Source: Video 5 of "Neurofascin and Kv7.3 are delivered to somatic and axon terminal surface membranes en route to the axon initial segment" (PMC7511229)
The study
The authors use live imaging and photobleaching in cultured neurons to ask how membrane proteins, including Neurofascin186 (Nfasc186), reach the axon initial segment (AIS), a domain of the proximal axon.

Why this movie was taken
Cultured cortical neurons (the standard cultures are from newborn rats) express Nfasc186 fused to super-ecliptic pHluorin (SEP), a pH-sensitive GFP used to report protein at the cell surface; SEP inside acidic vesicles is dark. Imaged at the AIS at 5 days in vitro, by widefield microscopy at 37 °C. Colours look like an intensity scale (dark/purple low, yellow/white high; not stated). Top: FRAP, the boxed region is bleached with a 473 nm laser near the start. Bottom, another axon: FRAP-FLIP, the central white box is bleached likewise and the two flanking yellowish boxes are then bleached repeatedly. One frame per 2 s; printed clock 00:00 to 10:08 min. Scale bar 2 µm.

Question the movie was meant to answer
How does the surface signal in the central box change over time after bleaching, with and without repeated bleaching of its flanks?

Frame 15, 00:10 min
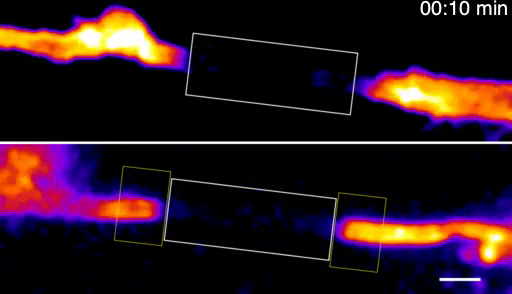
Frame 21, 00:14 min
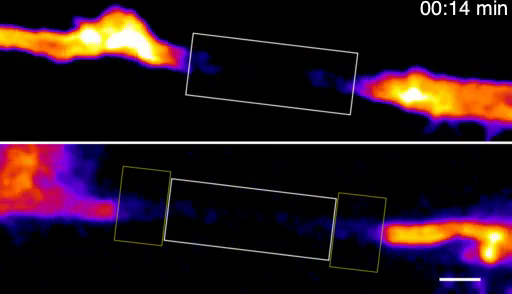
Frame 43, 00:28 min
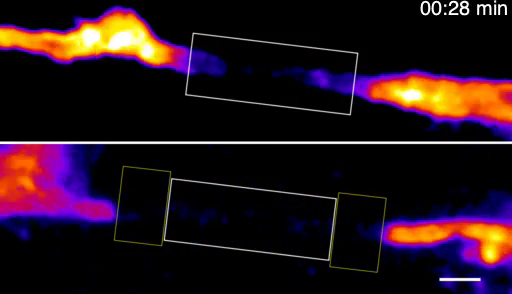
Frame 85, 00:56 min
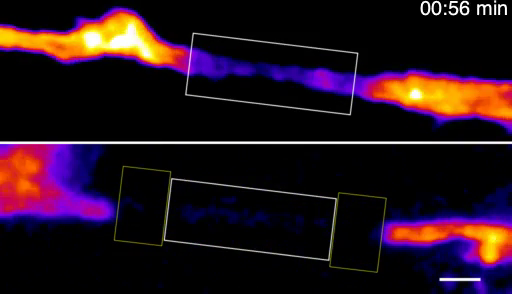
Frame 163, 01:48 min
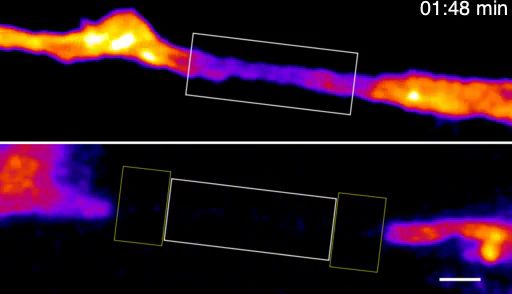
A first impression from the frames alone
The two axons disagree about how much Nfasc186 is immobile, and upper recovery slows more than a single fully mobile pool predicts. Seen (approximate, from display intensity): the upper midpoint regains about a tenth by 46 s after bleaching, about a quarter by 154 s and a little under half by 598 s. Calculation: one fully mobile pool with intact reservoirs would need an apparent diffusion coefficient falling from about 0.06 to about 0.03 µm²/s. A 25-40% immobile fraction would fix this. Yet in the lower axon less than a tenth remains next to the flanks, and even the leftover specks in its box fade roughly tenfold, so little seems permanently anchored there. Inference: reversible trapping on ankyrin-G, with minutes-long binding, could satisfy both. Stray laser light, a nonlinear display or different AIS maturity in the two neurons could produce the same mismatch.

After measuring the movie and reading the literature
Anchored neurofascin mismatch: stray laser light likely
In one bleached axon about half of the neurofascin seems held in place, while in one repeatedly bleached axon most of it disappears next to the bleached zones; slow stray bleaching by the laser can account for that difference at least as well as neurofascin letting go of its anchor, but no control in the paper decides between them.

Two axons from different neurons are compared, one bleached once and one bleached repeatedly at its flanks, and the test that would decide the cause (fixed-cell FLIP, or raw data) is not available.

In the single upper axon the bleached stretch refills from both ends and then slows. The midpoint reaches 8%, 22% and 43% of its starting brightness at about 50, 150 and 580 s, and a single diffusing pool would have to slow more than twofold. A pool split roughly in half, one part diffusing at about 0.1 µm²/s and the other staying put, removes most of the misfit. This half of the finding is seen, and the paper reports its essence: 46% recovery at this age, interpreted as anchoring by ankyrin-G because a mutant that cannot bind it recovers to 79%.

In the lower axon, if half the protein outside the flanks were anchored, half should stay. Instead 5-6% remains within about half a micrometre of the boxes and 15-22% at 1.2-3 µm on the right. The conflict is in the pixels on both flanks, although 'less than a tenth' applies only very close to the boxes.

Does the anchor let go within minutes? Each lower flank fitted alone, without stray light, suggests binding lasting 2-2.5 min. But the upper axon asks for release about ten times slower, and one common rate fits worse (RMSE 0.051) than a mobile pool, a 55% immobile pool and stray bleaching of about 0.27% per second (0.030, with two more parameters).

Is there stray light? In the first frame after the single strong pulse, the lower axon is already about 3-10% dimmer 3-5 µm beyond the box, farther than diffusion acts in 2 s. Scaled by the published laser settings, 7.5% becomes about 0.23% per second, close to the fitted value; this scaling is inference. Against it, the upper axon dims only 0-5% at the same distances, the near-edge bleach profile does not scale this way (0.14 at the calculated dose, 0.082 with the scale free), and soma and branch fade less than uniform stray light would give.

In the paper's stills, the Neurofascin-null culture shows the depletion, whereas the Purkinje axon stays bright just outside its flank boxes for 850 s. Preparations differ, so this is suggestive only.

Nearest other paper: PMC8289411, where the same protein exchanges at early clusters and is immobile at mature nodes.

Verdict: the slow-down and anchored fraction are ordinary and largely published. The mismatch is more likely accumulated stray bleaching (about 55%) than minutes-long trapping (about 25%), but this movie cannot separate them.

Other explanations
1. Reversible ankyrin-G trapping with minutes-long binding, little stray light. About 25%. For: each of 2 lower flanks fitted alone gives nearly the same values (D 0.20-0.21, bound 58-60%, koff 0.0067-0.0075/s, residence about 2-2.5 min; RMSE 0.048 and 0.030, best of the call-30 models). Against: the joint immobile-plus-stray fit is at least as good on the same flanks (0.033, 0.028); the upper axon wants koff about 0.0008/s, so one rate for both gives 0.051. Beside an absorbing boundary, release and slow bleaching of an anchored pool look the same (inference). Untested: no ankyrin-binding mutant was imaged with FRAP-FLIP in what I read.
2. The two axons differ in anchoring or AIS maturity. About 13%. Shared D and bound fraction with separate koff (0.0005 and 0.008/s), no stray: 0.037. Separate immobile fractions without exchange fail (0.084-0.094).
3. One fully mobile pool. Under 3%: 0.121 jointly, 0.067 at the upper midpoint.
4. Stray light with no diffusion. Under 2%: 0.10 on each lower flank, and the upper axon plainly recovers.
5. Display scaling or clipping alone. Under 5%: a fitted offset does not remove the upper slow-down; the two panels may be scaled differently and raw data are unavailable.

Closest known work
PMC7511229 (source; opened): same axons, same non-recovering fraction, AnkG dependence. Differs: does not compare FRAP immobility with FLIP depletion, and gives no off rate or stray-light estimate.
PMC8289411 (opened, passages), the nearest other paper: SEP-Nfasc186 FRAP and FRAP-FLIP; highly mobile in naked axons, partly mobile and exchanging at early clusters and heminodes, immobile at mature nodes. Same: graded, dynamic anchoring of the same protein. Differs: nodes, not the AIS; no binding-time fit in the passages seen.
PMC6839619 (opened, passages): an immobile NF186 pool in the proximal axon of DIV4 neurons. Differs: mostly vesicle traffic; no exchange rate seen.
PMC9396398 (abstract only): AnkG-neurofascin structure and affinity.
Zhang et al. 2012, cited by the source for untethered Nfasc186 D 0.34 µm²/s; not opened.
Left as new: only the two-axon mismatch and its model comparison, which is probably technical.

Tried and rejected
Bright 'debris' below the lower axon as an unconnected stray-light control: its steady part is the scale bar; the real faint structure there may join the T branch. So no unconnected object was available to test stray light. Calibrating FLIP spill from the upper axon's near-edge FRAP profile: failed against the data. Acquisition fading as the cause of the upper slow-down: correction lowers the immobile share only from 52% to 48%. A first version of the joint fits returned no output and was rerun with an implicit solver. Fitting the whole upper box is limited by the moving bulge, so the middle was used. Papers searched for AIS FRAP, single-molecule or off-rate measurements: none found giving a Nfasc186-ankyrin-G residence time at the AIS; openly licensed titles and abstracts only.

